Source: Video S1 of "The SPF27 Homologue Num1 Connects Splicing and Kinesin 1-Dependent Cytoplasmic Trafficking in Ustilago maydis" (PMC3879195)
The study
The authors delete num1, the gene for a homologue of the splicing factor SPF27, in the corn smut fungus U. maydis, and test what this does to filament growth, splicing and transport inside the cell.

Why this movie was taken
It shows the control strain AB33, with num1 intact, for comparison with a num1 deletion strain filmed separately. In AB33 the b genes are under a nitrate-inducible promoter, so cells shifted to nitrate minimal medium grow as filaments (hyphae); filming was 14 h after induction. Green is Yup1:eGFP, an endosomal t-SNARE fusion made from the constitutive Potef promoter and used to mark early endosomes; Yup1 has also been reported on vacuolar membranes. Single panel, GFP fluorescence only, widefield microscope. 50 images were taken, one every 0.46 s (253 ms exposure), for about 23 s; the file repeats many frames. Clock in hrs:min:sec.msec. Scale bar 10 µm.

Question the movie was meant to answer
How is the Yup1:eGFP signal distributed along the hypha, and does it move, and if so how, in the control strain?

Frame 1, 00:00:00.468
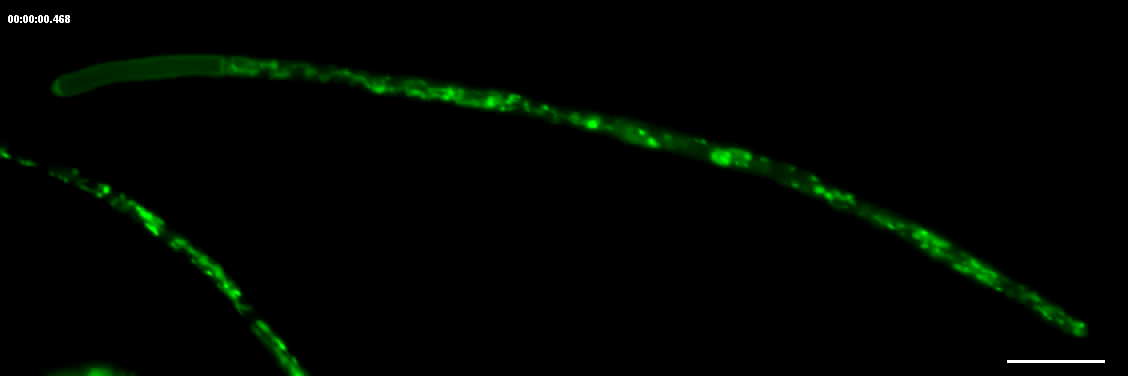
The main cell is a *Ustilago maydis* hypha that the induced b genes have switched from budding to polar growth. In such filaments, other work shows that the cytoplasm advances with the growing tip and septa seal off emptied compartments behind it. This hypha fits that pattern: one end is a smooth, faint compartment about 18 µm long, without organelles and cut off by a sharp boundary, probably a septum. The opposite end is therefore probably the growing tip, about 90 µm away.

Early endosomes are known to shuttle along microtubules, driven by kinesin-3 and dynein, carrying mRNAs and other cargo between tip and rear. The movie tests whether this traffic runs normally when num1 is intact, as the reference for the deletion strain.

Yup1-bearing membranes now occupy the whole living cell, from the septum to the tip, as small spots, short elongated patches and a few larger clumps, with no single dominant accumulation at the tip. The neighbouring hypha looks similar. Some larger or rounded structures may be vacuoles, since Yup1 can mark them too, or endosomes too crowded to resolve. One frame cannot show movement, and fast endosomes would smear during the 253 ms exposure, so some elongated patches may be moving.

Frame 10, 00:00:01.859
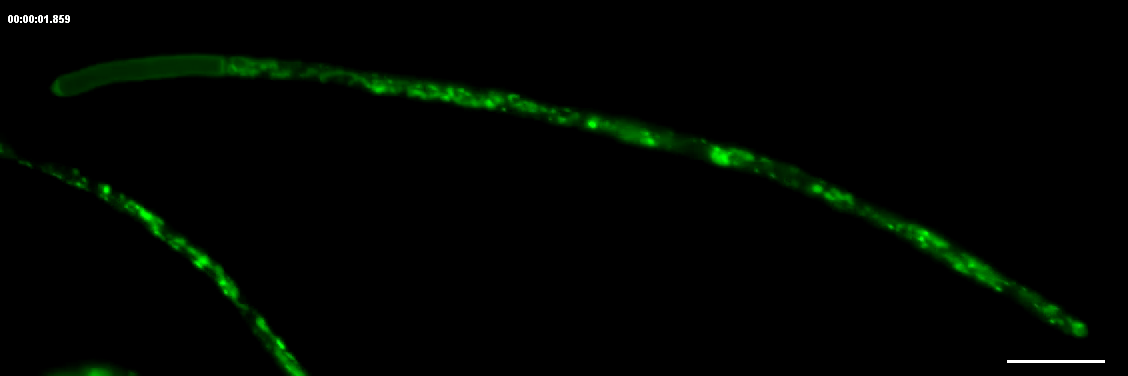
The hypha keeps part of its Yup1-bearing membrane in rapid motion while the rest stays anchored. In the roughly 8 µm stretch behind the bright mid-hyphal spot, small spots and patches rearrange at each 0.46 s step, yet that spot and a hook-shaped patch at the stretch's rear edge hold position. The large clump nearer the tip also stays in place, changing only slightly in outline.

Bulk cytoplasmic flow would probably carry neighbours along together, so it explains this poorly. Motor-driven early endosomes passing stationary membranes fit better; the latter may be vacuoles or paused endosome clusters. Crowding hides most single endosomes, but in the dim, sparsely filled stretch just tipward of the large clump one small spot can be followed. It moves rearward about 2.6 µm in 1.4 s, close to the 2 µm/s known from other work, while small spots on the opposite edge stay put. Its motor is not visible: in these filaments most endosomes run along bundles of oppositely oriented microtubules (PMC4148197), so direction alone does not name it.

Overall distribution is unchanged, with no build-up at the tip, and no organelles enter the empty rear compartment, consistent with a closed septum.

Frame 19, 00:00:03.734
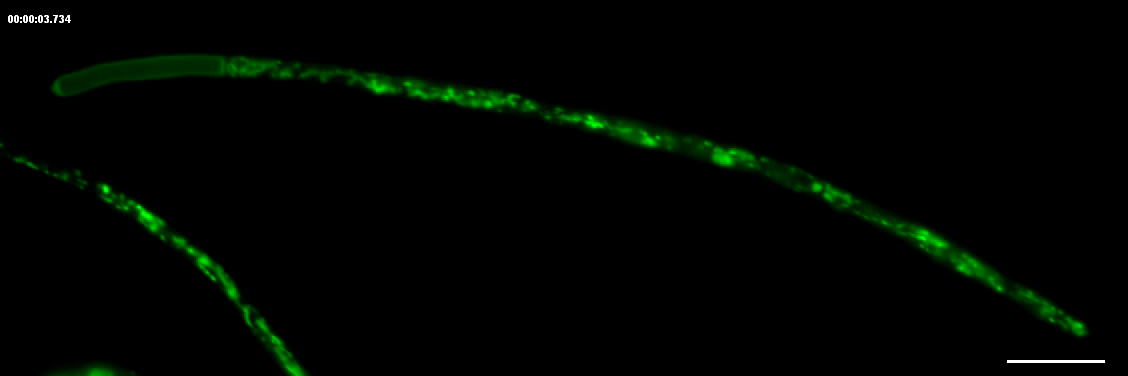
The neighbouring hypha now gives the clearest evidence for directed endosome traffic. A Yup1-bearing spot runs along the cell's inner edge, away from a bright, round body that stays put: it passes the end of a large patch, enters a sparsely filled gap and appears there as a slender streak at 3.7 s, having covered about 4 µm in under 2 s. Close to the round body, small spots also rearrange along one side, but too crowded to follow. A steady run of about 2 µm/s along one edge fits an endosome, or a few together, on a microtubule, with exposure blur stretching it. Which pole of this cell it approaches, and which motor drives it, remain unknown.

In the main hypha, the mid-hyphal spot dims, then brightens and lengthens without leaving its place, so endosomes probably gather at and leave this site. The clump nearer the tip also loosens, and the stretch just tipward loses most of its spots, leaving a smooth, dim area, possibly a vacuole or nucleus. The tip gains no lasting accumulation.

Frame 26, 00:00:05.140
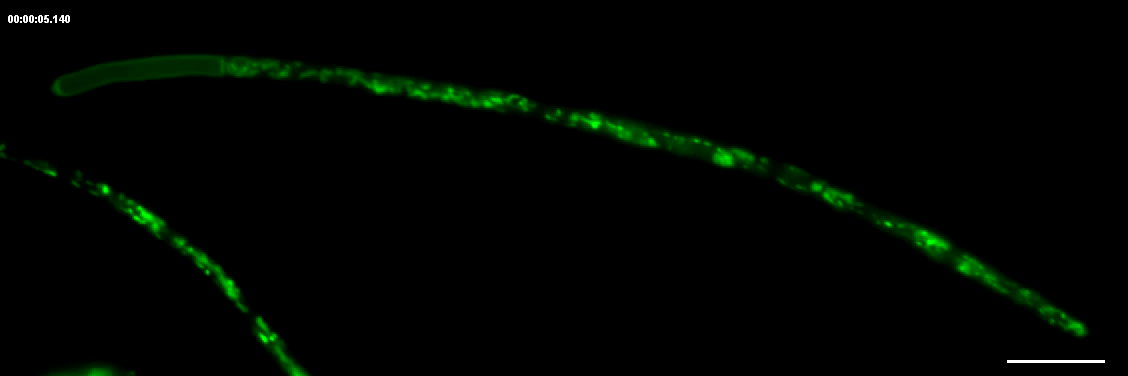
The neighbouring hypha carries endosomes across a narrow gap without filling it with membrane. The streak seen there at 3.7 s leaves the gap, which reopens to roughly 1.5 µm by 5.1 s, and continues into the patch beyond as a bright spot, about 3 µm farther from the round body in 1.4 s. What crossed was therefore a running endosome or a small group, not a lasting extension of membrane.

Elsewhere in that cell, a streak beside a patch is replaced by a compact spot that stays nearly still for about a second, as expected if a running endosome paused. Spots next to the round, stationary body shift about 2 µm toward the large patch, leaving emptier cytoplasm behind; this suggests a direction, though individual matches there remain uncertain.

In the main hypha, a row of small spots appears along one edge of a smooth, dim stretch behind the persistent clump. Endosomes are probably passing around a large organelle, either a vacuole or a nucleus. The tip still gains no accumulation.

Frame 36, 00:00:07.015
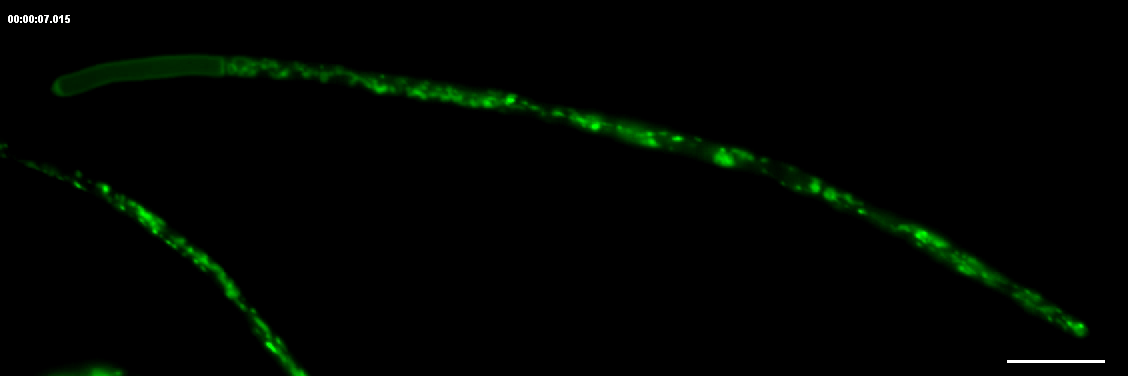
The main hypha now sends endosomes rearward in two places at once. Along the edge of the smooth, dim stretch behind the persistent clump, a bright spot moves about 2 µm rearward from 5.6 to 7.0 s. Some 20 µm nearer the tip, another crosses a sparse stretch, about 3 µm rearward between 5.1 and 7.0 s, or 1.6 µm/s. Such stepwise runs fit motor-driven transport better than chance regrouping. Dynein may drive them, but kinesin-3 could too, because endosomes can change direction by hopping between oppositely oriented microtubules in a bundle (PMC4148197).

Sparse stretches are lulls in traffic rather than barriers: changing small spots appear between the hook-shaped patch and the mid-hyphal spot, and by 7.0 s they form a chain nearly bridging them. In the neighbouring hypha, the spot that crossed the gap stays put from about 5.6 to 7.0 s, a pause after its run, and only one small spot enters the gap behind it.

The hook-shaped patch briefly surrounds a dark centre, then compacts without leaving its place. That fits endosomes regrouping around a small organelle, or a small vacuole changing shape. The mid-hyphal spot keeps its position, so some of its membrane is probably anchored while other endosomes come and go. The small focus at the tip brightens only slightly.

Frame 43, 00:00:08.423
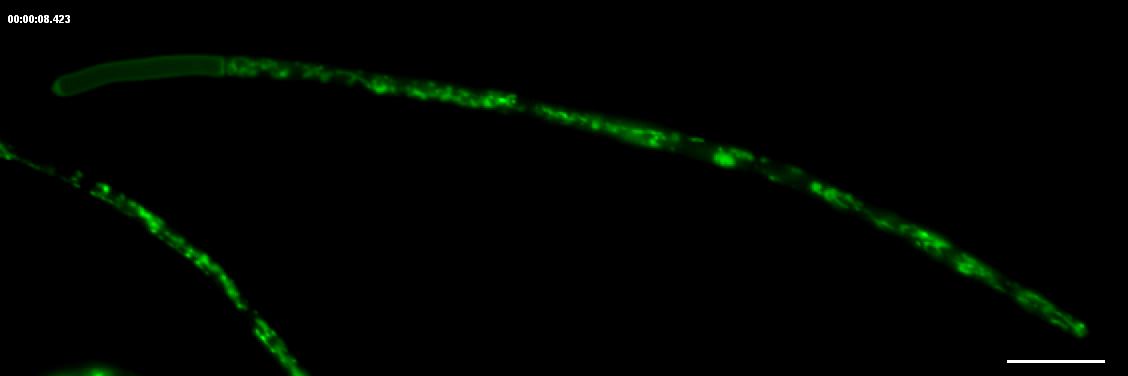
The main hypha releases a group of endosomes rearward from its mid-hyphal site. The brightest part leaves the spot by 7.5 s and lies about 2 µm closer to the rear by 8.4 s, while the site it left loses about a third of its relative brightness; by then small spots string from the group to the large patch tipward. Most of the earlier brightness was therefore endosomes crowded there for a while; whether some membrane stays anchored cannot be told from this moment.

The chain that nearly reached the hook-shaped patch clears beside it, leaving a gap of 1–2 µm. In the neighbouring hypha, the spot that had paused beyond the gap begins to move back toward the round body, about 1 µm by 8.4 s. If it is the same endosome, it has reversed.

Along the smooth, dim stretch, the rearward-moving endosome becomes part of a streak and then a bright spot about 1.5 µm farther rearward by 8.0 s. The streak is about 3 µm long, too long for one endosome blurred at 2 µm/s, so others probably overlap it. The second rearward runner, nearer the tip, slows and merges with the cluster behind it.

The large clump holds its place, so stationary and mobile membranes still coexist, and the tip gains no accumulation.

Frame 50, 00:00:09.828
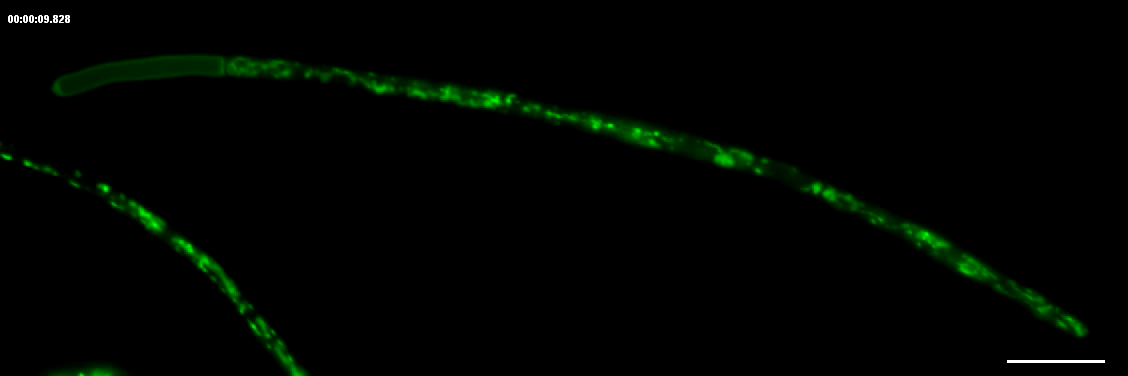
The hyphae shift endosomes between stretches without changing their overall spread. In the neighbouring hypha's narrow stretch, Yup1-bearing spots extend inward from a patch at the edge of view, forming a single-file row by 9.8 s, as expected if endosomes share one or a few microtubules. Beside the stationary round body, a streak breaks up, and a small spot steps about 0.7–0.8 µm per image toward the large patch. At the same time, two spots cross the gap near the bend in the opposite direction, toward the round body; the first covers about 2 µm in 0.9 s. The cell thus carries endosomes both ways, at roughly the speed known for motor-driven runs, though its polarity, and so the motor, is unknown.

The main hypha also refills its gap beside the hook-shaped patch, supporting lulls rather than barriers, and the mid-hyphal focus returns at its old position, so that site is reused or partly anchored. Tipward of the persistent clump, a spot runs rearward about 2 µm and reaches the clump's edge; both sides of the clump are otherwise emptier, exposing smooth, dim cytoplasm or large organelles. The clump stays, and the tip gains no accumulation.

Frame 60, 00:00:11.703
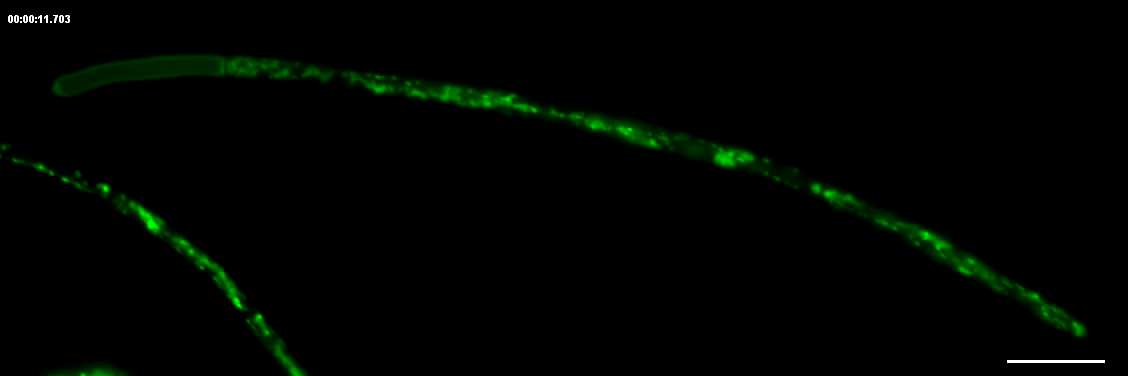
Both hyphae keep exchanging endosomes between neighbouring clusters, and individual Yup1-bearing membranes show pauses between runs. In the neighbouring hypha, a small cluster appears in the gap behind the large patch at 10.3 s. By 10.8 s a continuous band spans it, and by 11.7 s this has thinned to a dim bridge. Filling within about 1 s fits motor-driven traffic, although the direction of entry is unresolved.

Near that cell's bend, the two spots crossing the gap toward the round body catch up with each other: the second runs about 2 µm from 9.8 to 10.8 s and joins the first in one bright spot. That spot then stays within about 0.6 µm for the next second while the cytoplasm beside it partly clears. Arriving endosomes have therefore probably paused together, perhaps after detaching from their motors. A smaller spot on the cell's inner edge also stays put.

In the main hypha, a bright group tipward of the mid-hyphal site starts to drift rearward, about 1 µm by 11.7 s. The persistent clump compacts, and tiny spots line the dim stretch tipward of it, at least one moving rearward, supporting passage around a large organelle. Membranes briefly outline a darker centre near the tip at 10.8 s, but no accumulation follows.

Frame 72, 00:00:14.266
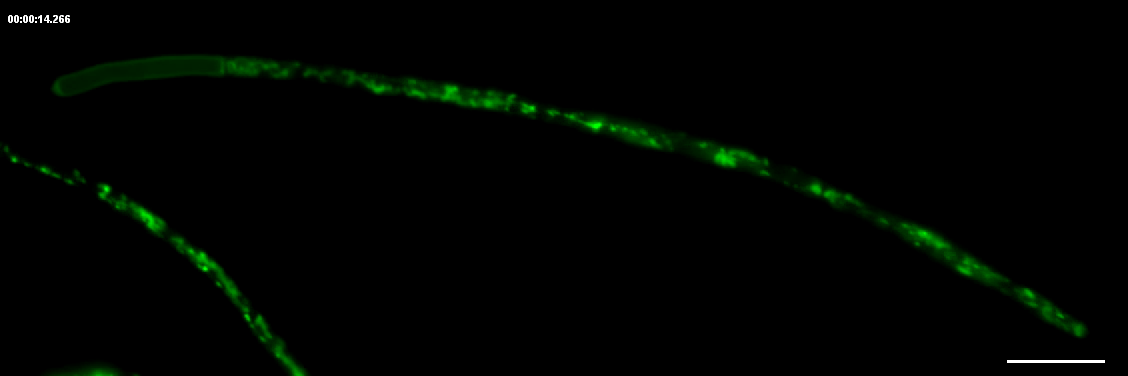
Individual endosomes in the neighbouring hypha now alternate between running and pausing. The bright Yup1-bearing spot near the bend, earlier held within about 0.6 µm, moves back away from the round body by roughly 0.6 µm per step until 13.1 s, then stays put. About 2 µm in 1.4 s is slower than a full-speed run, as expected for several endosomes or for brief halts, but too directed for free diffusion. On the same inner edge, another spot runs the opposite way, about 2.7 µm from 12.6 to 14.3 s, so traffic there is two-way. A thin strand about 2.5 µm long also links the round body to the large patch at 13.7 s, then breaks into spots, so that path is reused.

The main hypha shows two-way traffic too. A bright spot leaves the tipward side of the persistent clump and runs about 2 µm toward the tip from 13.1 to 14.3 s, along the edge of the dim stretch. Behind the clump another spot also heads tipward, toward it. Farther back, the bright group keeps drifting rearward, about 3 µm since 11.7 s, and by 14.3 s the mid-hyphal site it reaches is about 1.5 times brighter. Endosomes therefore gather again at a site used before. The clump itself holds its place, and the tip gains no accumulation.

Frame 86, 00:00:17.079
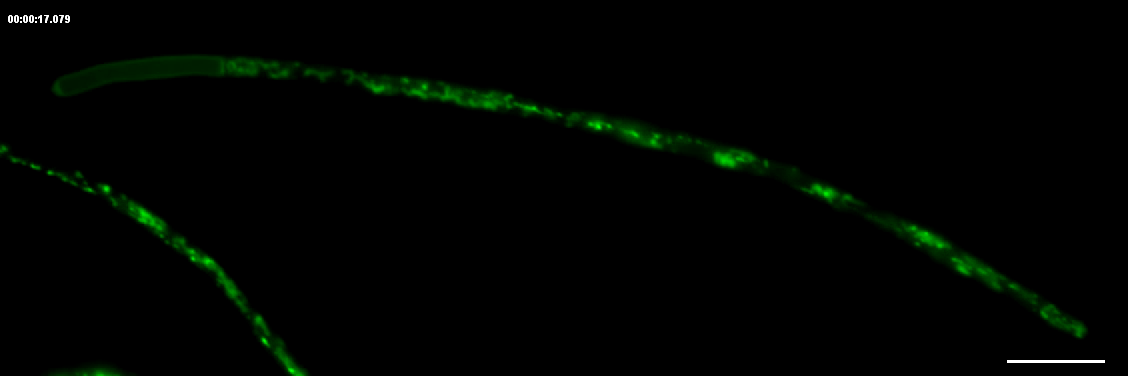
The main hypha completes a clear tipward endosome run. The Yup1-bearing spot that left the persistent clump lengthens into a short streak and travels along one edge of the dim stretch, about 4 µm from 14.3 to 17.1 s, until it reaches the next cluster toward the tip. At about 1.6 µm/s it fits motor-driven transport of two or three endosomes on one track, or of a short tubule. Two small spots on the opposite edge stay put, arguing again against bulk flow.

Behind the mid-hyphal site, a loose group just tipward of the large rear patch spreads into a short chain by 15.2 s, gathers into a bright spot that stays put from 15.7 to 16.1 s, then draws out into a strand about 5 µm long by 17.1 s that meets the patch. Several endosomes probably share a track there, though a tubule is possible, and the direction is unresolved. The mid-hyphal focus dims in place by 16.1 s and brightens again by 17.1 s, as a site that endosomes repeatedly enter and leave would.

In the neighbouring hypha, the bright spot near the bend ends a pause of about 2 s and runs another 2.6 µm away from the round body by 17.1 s. The single-file row nearly reaches the round body. The persistent clump compacts, and the tip gains no dominant accumulation.

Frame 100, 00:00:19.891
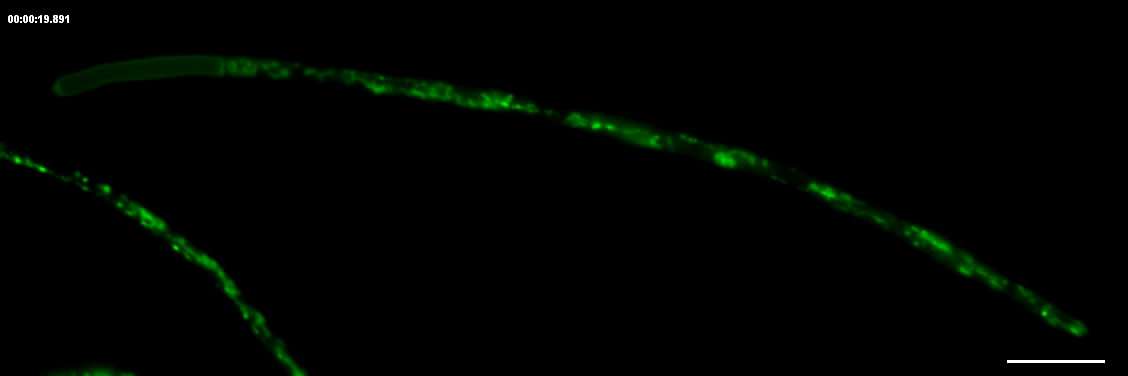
The neighbouring hypha turns an endosome around. The bright Yup1-bearing spot that had run away from the round body now moves back toward it, about 3 µm from 17.1 to 19.4 s, and a second spot follows about 2 µm behind at a similar pace. If the bright spot is one endosome throughout, it has reversed within one image or two, as expected when an endosome changes motor or hops to an oppositely oriented microtubule. The single-file row opens a gap before the round body.

The main hypha breaks up the strand that linked its large rear patch to the next cluster, so traffic through this narrow stretch is again intermittent. The strand separates into spots by 17.5 s and its tipward half fades by 18.5 s. At 19.9 s about 3 µm is left nearly empty, apart from faint spots. Separate spots favour several endosomes sharing a track over one tubule, although a tubule could also fragment. The brightest spot near the patch stays within about 1 µm until 19.4 s, then is replaced by dimmer ones, so some endosomes probably paused there; whether they then entered the patch is unresolved.

The persistent clump stays in place, extending tipward again. From about 18 s, two compact foci hold still near the apex, one about 1 µm and one about 4–5 µm behind it; neither exceeds the clusters farther back.

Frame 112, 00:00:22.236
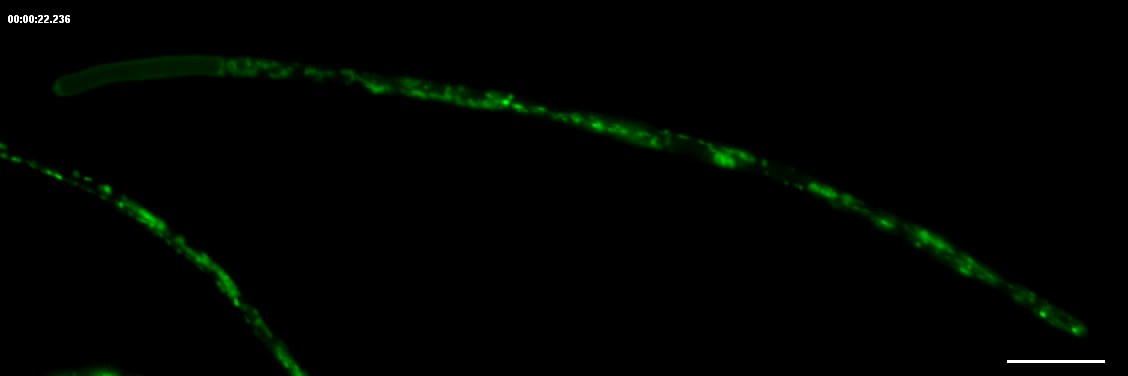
The neighbouring hypha runs endosomes past organelles that do not move, and toward each other. A bright Yup1-bearing spot on the inner edge runs about 2.5 µm toward the round body from 19.9 to 21.3 s, at 1.8 µm/s, and merges with the large patch. Meanwhile the single-file row extends the other way, toward the round body, and by 20.8 s a thin, beaded strand passes along the body's inner side and reaches the patch; it has broken up by 21.3 s. Two small spots on the outer side, 2–3 µm from the body, hold position throughout. Opposite movements within a few micrometres of stationary spots argue strongly against bulk flow and fit transport along microtubule tracks. At the row's end, a bright spot barely moves from 21.8 to 22.2 s, probably another pause. Near the bend, the spot that had turned around crosses the gap again and keeps moving toward the round body, now more slowly.

In the main hypha, the narrow stretch emptied at 19.9 s refills between about 21.3 and 22.2 s with a chain joining the rear patch to the next cluster, again indicating a lull, not a barrier. The chain seems to extend rearward from that cluster, but individual matches there remain uncertain.

The persistent clump stays put and the tip keeps only small foci, so over about 22 s rapid, intermittent, two-way traffic rearranged the endosomes locally while their overall spread stayed nearly constant.

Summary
The *U. maydis* hypha keeps its cytoplasm in the living tipward compartment, probably behind a closed septum, and Yup1-bearing membranes remain spread through it. Within that spread, endosomes run both ways along the cell, pause, crowd together and disperse, while other membranes stay put. In the main hypha, endosomes ran rearward at two places at once (5.1–7.0 s), and another left the persistent clump and ran about 6 µm tipward (13.1–17.1 s); both were near 1.3–1.7 µm/s. The mid-hyphal site lost a group rearward by 8.4 s, then brightened again at the same place around 14 s as another group arrived. In the neighbouring hypha, a spot crossed a narrow gap at about 2 µm/s and paused; a bright spot there, perhaps the same endosome, then moved back and forth across the gap until the end. The clump changed outline but held its place within about 0.2 µm. Movement both ways past fixed structures argues against bulk flow. Kinesin-3 and dynein drive such traffic in other work (PMC4148197), but this movie shows neither motors nor microtubules. Signal fell by about a third everywhere alike, as bleaching would cause, and the distribution was nearly unchanged.

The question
In control hyphae, Yup1:eGFP marks spots, short patches and larger clumps along the whole living cell, with no dominant accumulation at the tip (0.468, 9.828 and 22.236 s). Much of it moves lengthwise, rapidly and intermittently, while some stays put. Where the cytoplasm is sparse, single spots or short streaks can be followed over several images: rearward at 4.7–8.0 s and tipward at 13.1–17.1 s in the main hypha, and in both directions in the neighbour. These runs, mostly 1–2 µm/s including slow steps, show that movement is bidirectional. Mechanism is answered only partly. Crowding hides most endosomes, identity through a patch is uncertain, and direction does not name the motor, because the endosomes run along bundles of oppositely oriented microtubules (PMC4148197). Comparison with the deletion strain needs its own movie.

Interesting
1. The persistent clump keeps its place beside smooth, dim stretches, and endosomes run along their edges (5.6–8.0 and 14.3–17.1 s). They may be skirting a vacuole or nucleus. I am confident of the stability and the edge-bound runs, less so of the organelle's identity. A vacuolar dye such as CMAC, a nuclear marker and a specific endosome marker would distinguish these.

2. Near the neighbour's bend, a bright spot reverses repeatedly (about 11.7 and 17.1 s), with pauses between runs. It could be one endosome or group changing motor or hopping between microtubules, or different endosomes meeting there; I moderately favour the first. Photoactivating single endosomes, with labelled microtubules and motors, would test this. Faster imaging would also show whether the longer strands (17.1 s) are convoys or tubules.

3. The empty rear compartment keeps a faint, even signal with a brighter rim and no moving spots. It fades in step with the living compartment, which fits leftover GFP on membrane, but wall autofluorescence could bleach too. Imaging an unlabelled strain would test autofluorescence, and a plasma membrane marker would show whether membrane remains. A wall stain could confirm the septum.

